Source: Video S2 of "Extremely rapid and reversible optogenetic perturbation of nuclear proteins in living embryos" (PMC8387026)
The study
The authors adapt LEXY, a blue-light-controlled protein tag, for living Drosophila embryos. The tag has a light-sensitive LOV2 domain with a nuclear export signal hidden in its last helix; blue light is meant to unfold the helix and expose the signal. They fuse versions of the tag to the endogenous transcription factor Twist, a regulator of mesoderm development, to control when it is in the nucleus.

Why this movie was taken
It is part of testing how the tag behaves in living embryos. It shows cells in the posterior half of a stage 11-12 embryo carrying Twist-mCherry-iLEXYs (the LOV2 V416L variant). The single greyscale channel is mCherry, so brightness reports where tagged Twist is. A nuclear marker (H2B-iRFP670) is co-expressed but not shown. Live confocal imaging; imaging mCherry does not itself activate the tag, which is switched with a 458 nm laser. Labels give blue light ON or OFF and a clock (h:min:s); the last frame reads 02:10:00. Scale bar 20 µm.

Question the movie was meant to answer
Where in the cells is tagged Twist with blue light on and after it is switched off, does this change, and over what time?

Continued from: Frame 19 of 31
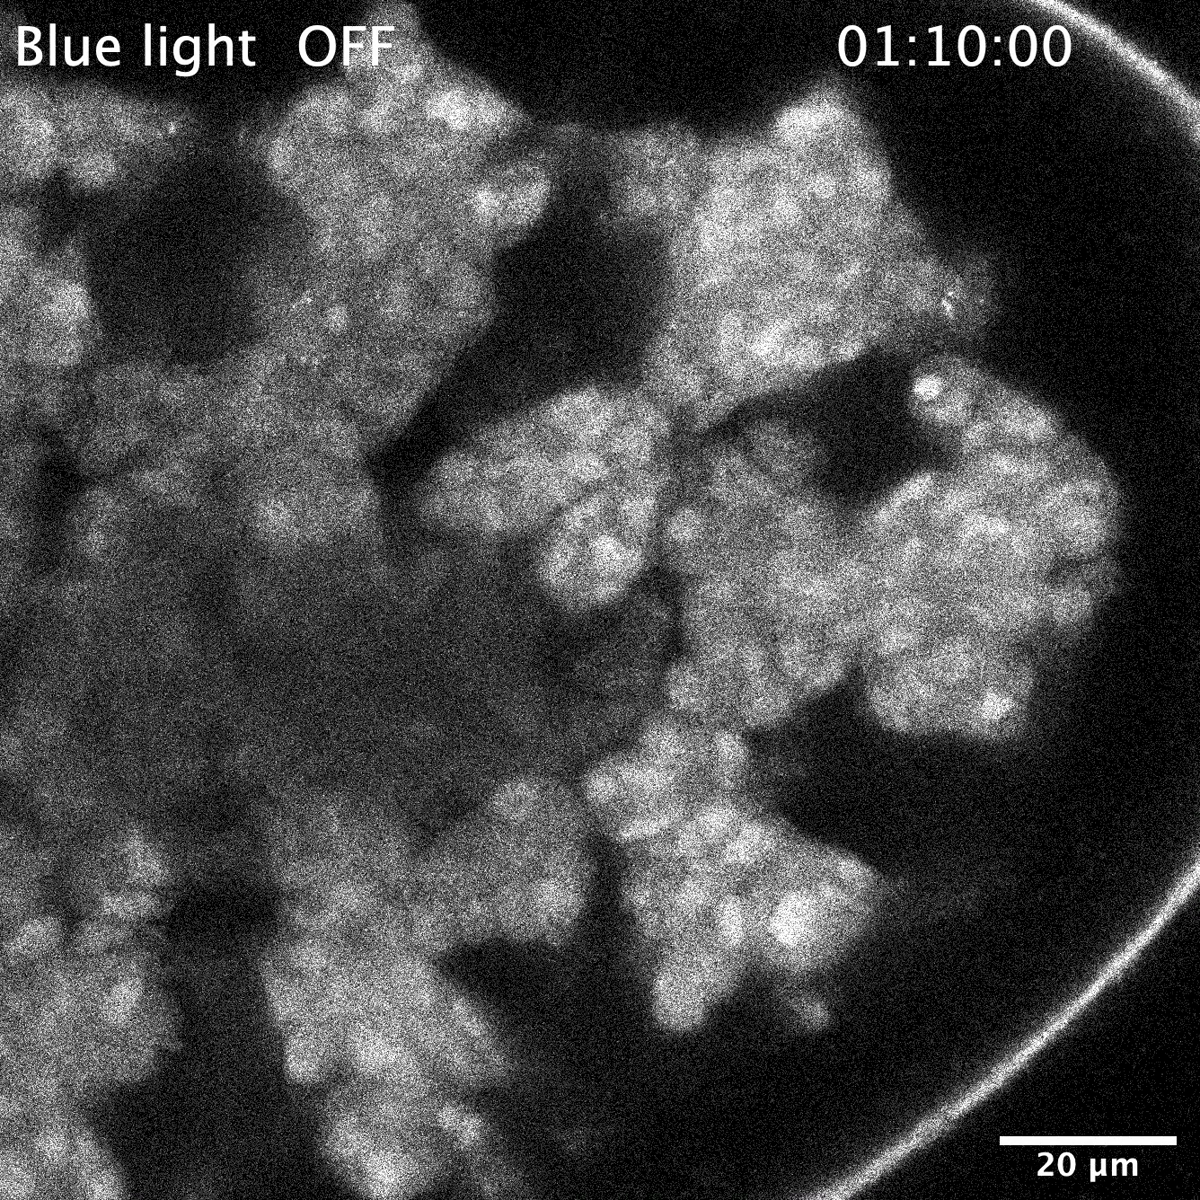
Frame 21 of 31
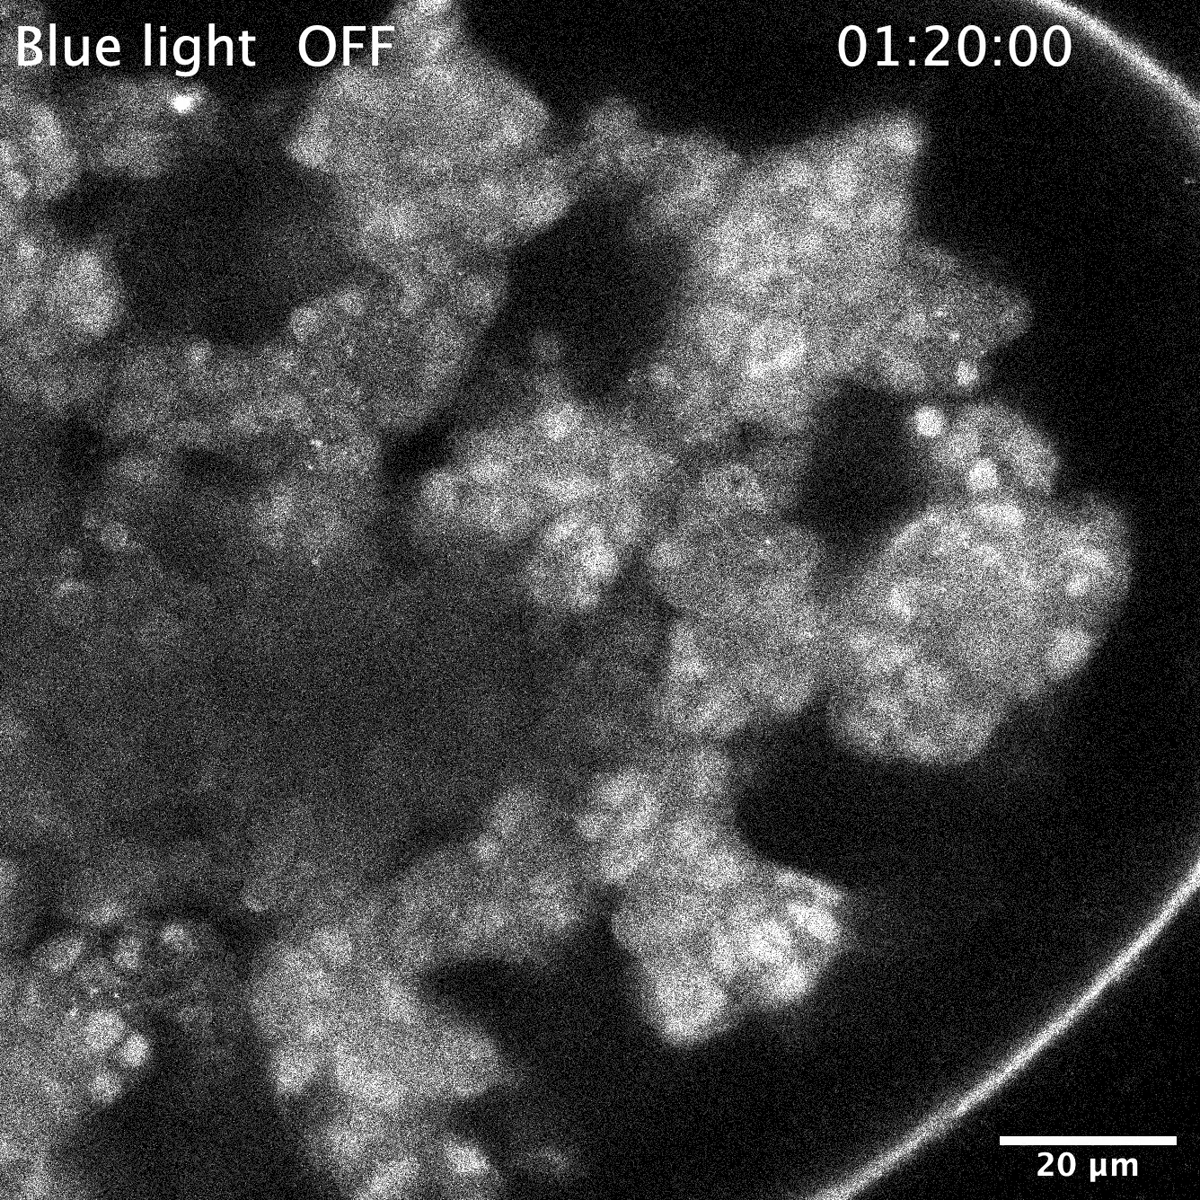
Twist remains in excess in nuclei, but gains little over these 10 min and unevenly between cells. Nucleus-sized patches stand out at the rims of the posterior-most and ventral-side blocks, while the interiors of the posterior-most block and its inner neighbour stay nearly even. Cytoplasmic Twist therefore probably remains substantial, although overlapping cells could blur the contrast. Cell-to-cell differences in Twist level may add to it: in other work, mesodermal Twist is patterned into high and low domains by these stages.

The ventral-side cell I suspected of rounding up or dying is replaced by several bright patches with darker gaps, which makes death less likely; they are probably neighbouring nuclei.

A small cell group is separating from the posterior-most block as a dark cleft deepens. It carries two compact, roughly 3-4 µm bright bodies, one present throughout and one distinct from 75 min. They could be Twist-rich nuclei or condensed dying cells. Anterior blocks dim and become speckled, perhaps because tissue is moving out of the plane.

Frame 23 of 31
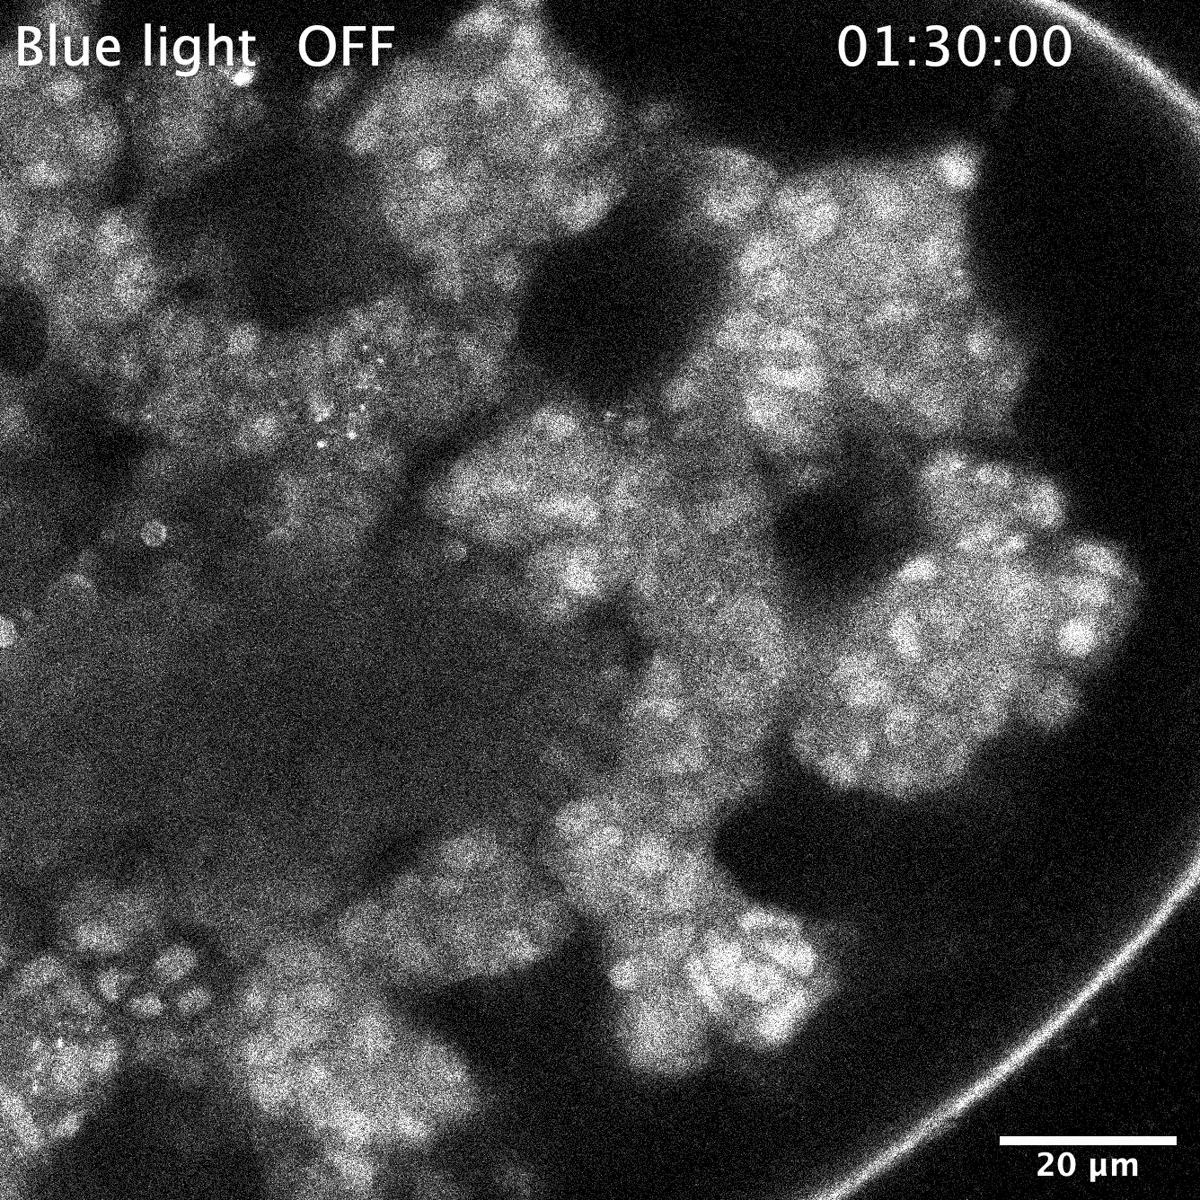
Twist's nuclear excess is a little clearer in most blocks, so import is probably still slightly ahead of export 90 min into darkness. Nucleus-sized patches now reach into the interior of the posterior-most block and mark several anterior blocks. In a loose anterior group, separate oval nuclei stand out against dim surroundings. Some of the gain could be a better focal plane, and cytoplasmic Twist remains well above background elsewhere, so the return still looks partial.

The two compact bodies in the small separating group are gone by 85 min, replaced by several nucleus-sized patches. That favours cells shifting through the plane, but does not rule out death.

The mesoderm's slide as a sheet is now faster: the outer edge of the dorsal-side blocks shifts roughly 7 µm toward the posterior pole in 10 min while ventral-side blocks shift anteriorly. This shared direction suggests germ-band retraction, which begins at stage 12, rather than local regrouping alone.

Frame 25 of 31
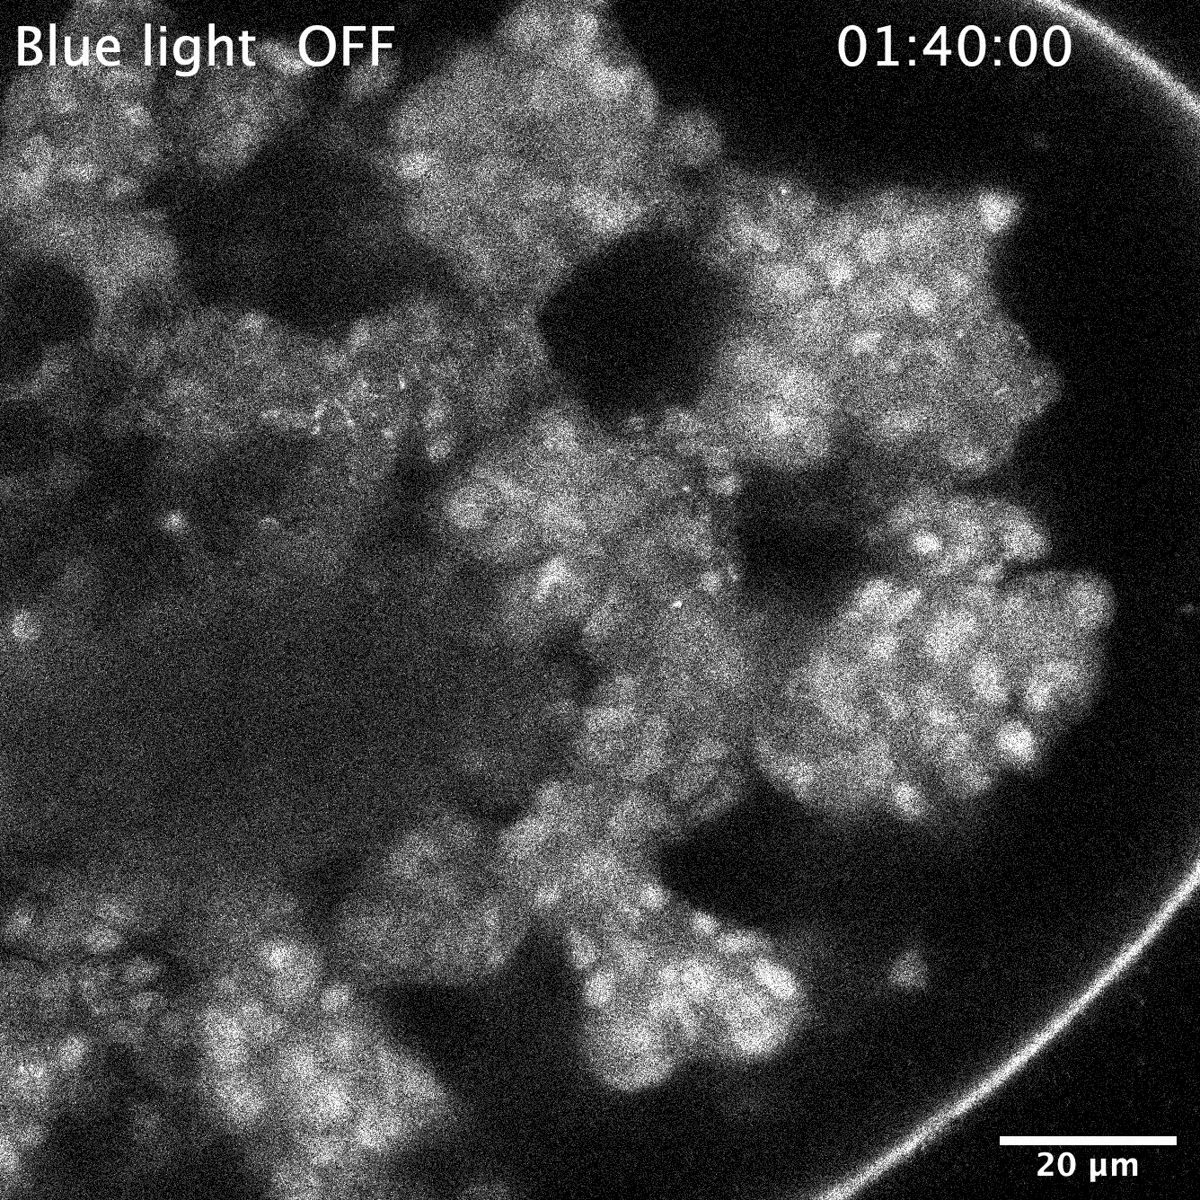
Nuclear Twist is more sharply resolved 100 min into darkness, so import probably still slightly exceeds export. Separate nucleus-sized patches with darker gaps now run through much of the posterior-most block, where fewer stood out at 90 min, and the crowded bright group in the ventral-side block now shows as distinct nuclei. Signal between patches still exceeds the surrounding tissue, so a cytoplasmic pool remains. The gain is uneven: the inner tissue beside these blocks stays nearly uniform, and the loose anterior group loses its clear ovals, probably by leaving the optical plane, so it was weak evidence for recovery.

The mesoderm keeps sliding around the posterior pole: dorsal-side blocks advance another 5-7 µm posteriorly while ventral-side cells move anteriorly, strengthening the case for germ-band retraction. This brings new cells into view, so part of the sharpening may be sampling. One isolated Twist-positive body appears beyond the ventral-side block; it could be a single mesodermal cell or the tip of a deeper group.

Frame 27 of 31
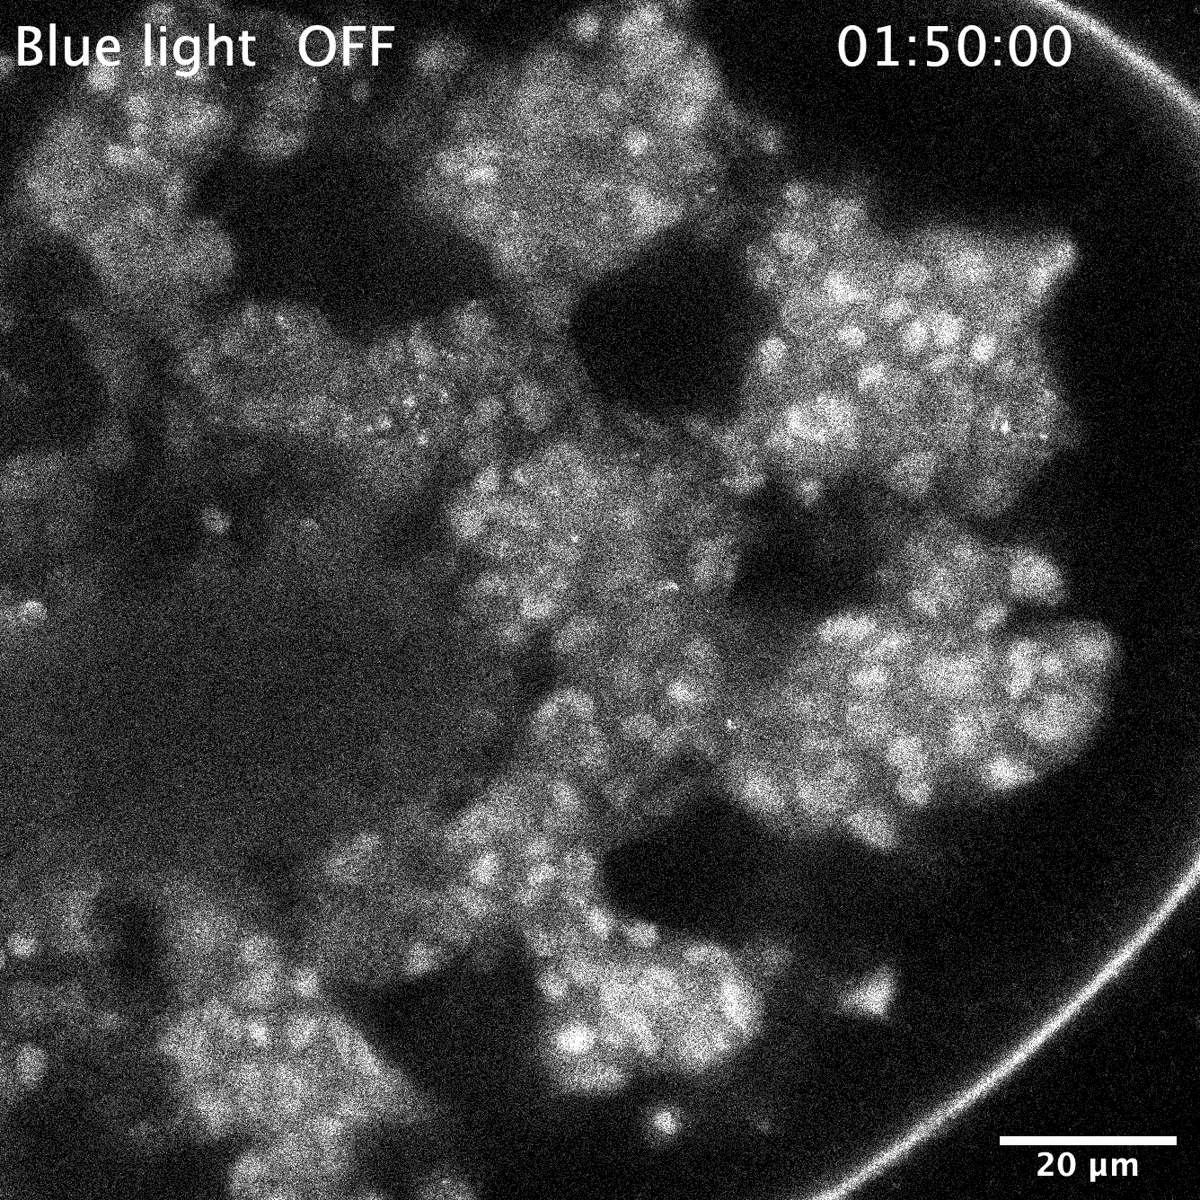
Twist's nuclear excess becomes sharper in the dorsal-side posterior block, where broad patches at 100 min resolve into many separate bright nuclei by 110 min. More nuclei also emerge in the inner tissue, which I had called nearly uniform. The posterior-most block gains little contrast. In the ventral-side block the nuclei around the rim stand out more strongly, while those in its core merge into a diffuse bright mass. Import may therefore be nearing balance with residual export in some cells, with the remaining gains partly reflecting which cells enter the plane. The signal between nuclei remains well above surrounding tissue, so Twist is still shared between compartments.

The mesoderm keeps sliding, roughly 7-9 µm posteriorly at the dorsal-side block and 4-7 µm anteriorly on the ventral side, as expected for germ-band retraction. The cleft beside the posterior-most block partly closes, so the small group I described as separating is probably still attached. The isolated Twist-positive body brightens and becomes angular, and a second appears nearby; they may be single mesodermal cells, perhaps muscle precursors, or tips of deeper tissue.

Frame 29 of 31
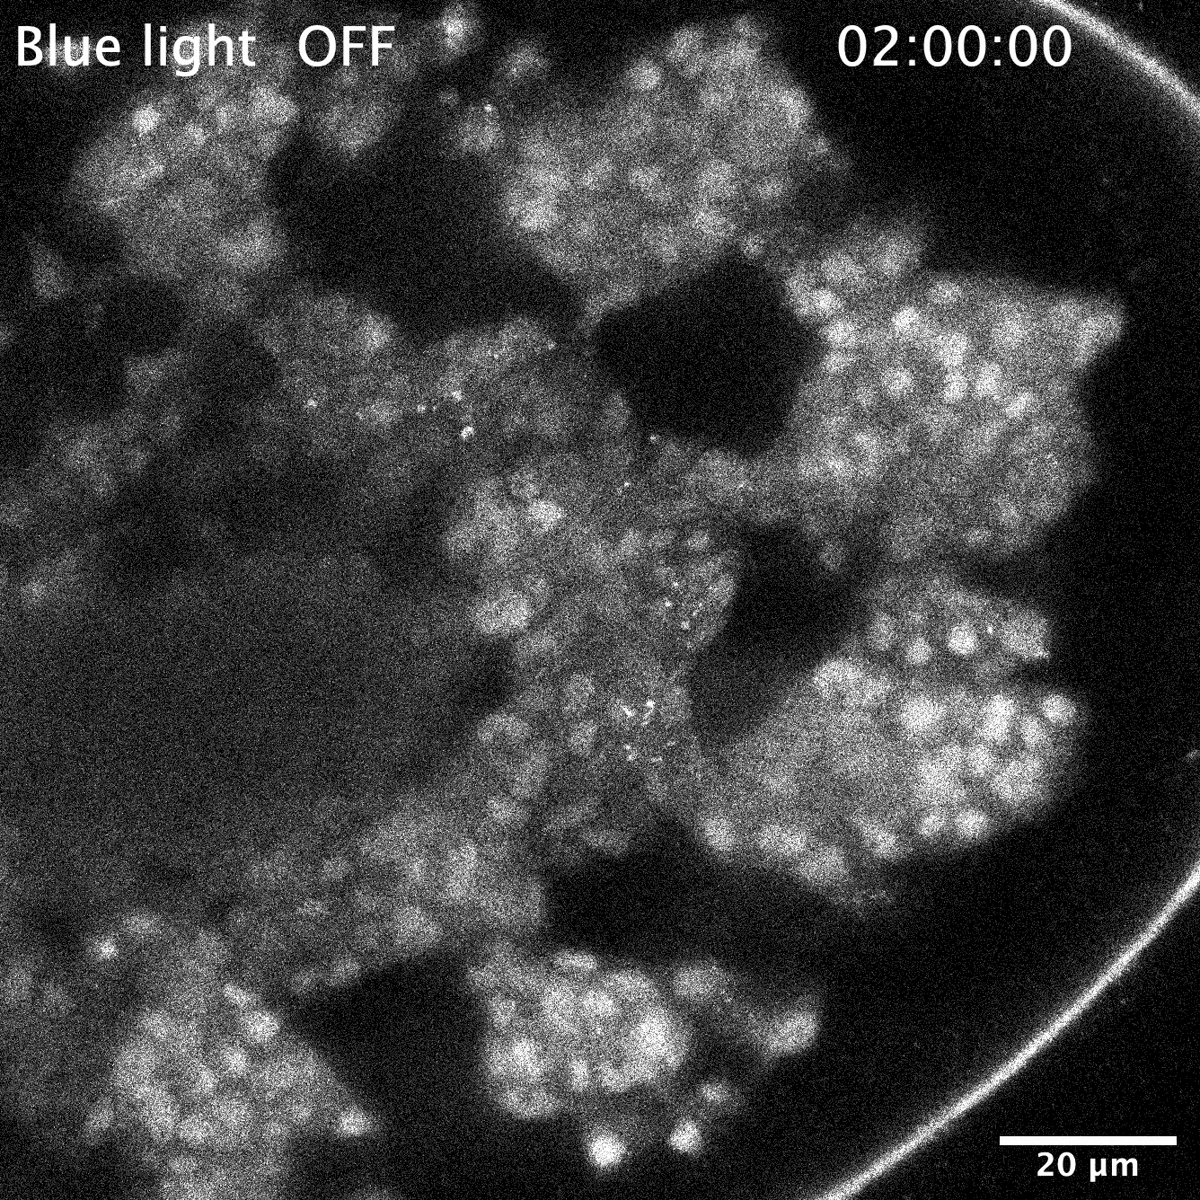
Nuclear Twist remains clearly enriched two hours into darkness, but there is little uniform gain, which fits import having come close to balance with residual export. At the posterior end of the posterior-most block, nuclei are brighter and better separated, while its inner part becomes more even. In the ventral-side block separate nuclei reappear in the core, and those in the dorsal-side posterior block hold their contrast. The mixed changes within one block probably reflect which cells lie in the plane more than new import, and substantial cytoplasmic Twist still surrounds the nuclei.

Tissue movement continues as expected for germ-band retraction: dorsal-side blocks advance about 7-9 µm posteriorly, and ventral-side cells move 7-9 µm anteriorly. The gap between the posterior-most block and the inner tissue lengthens into a curved cleft, so these layers may be separating. Cells now nearly bridge the angular body to the ventral-side block, which makes it more likely part of an extended group than a single cell. Submicron-to-micron specks in the inner tissue are too small for nuclei; they may be lysosomal mCherry or autofluorescence.

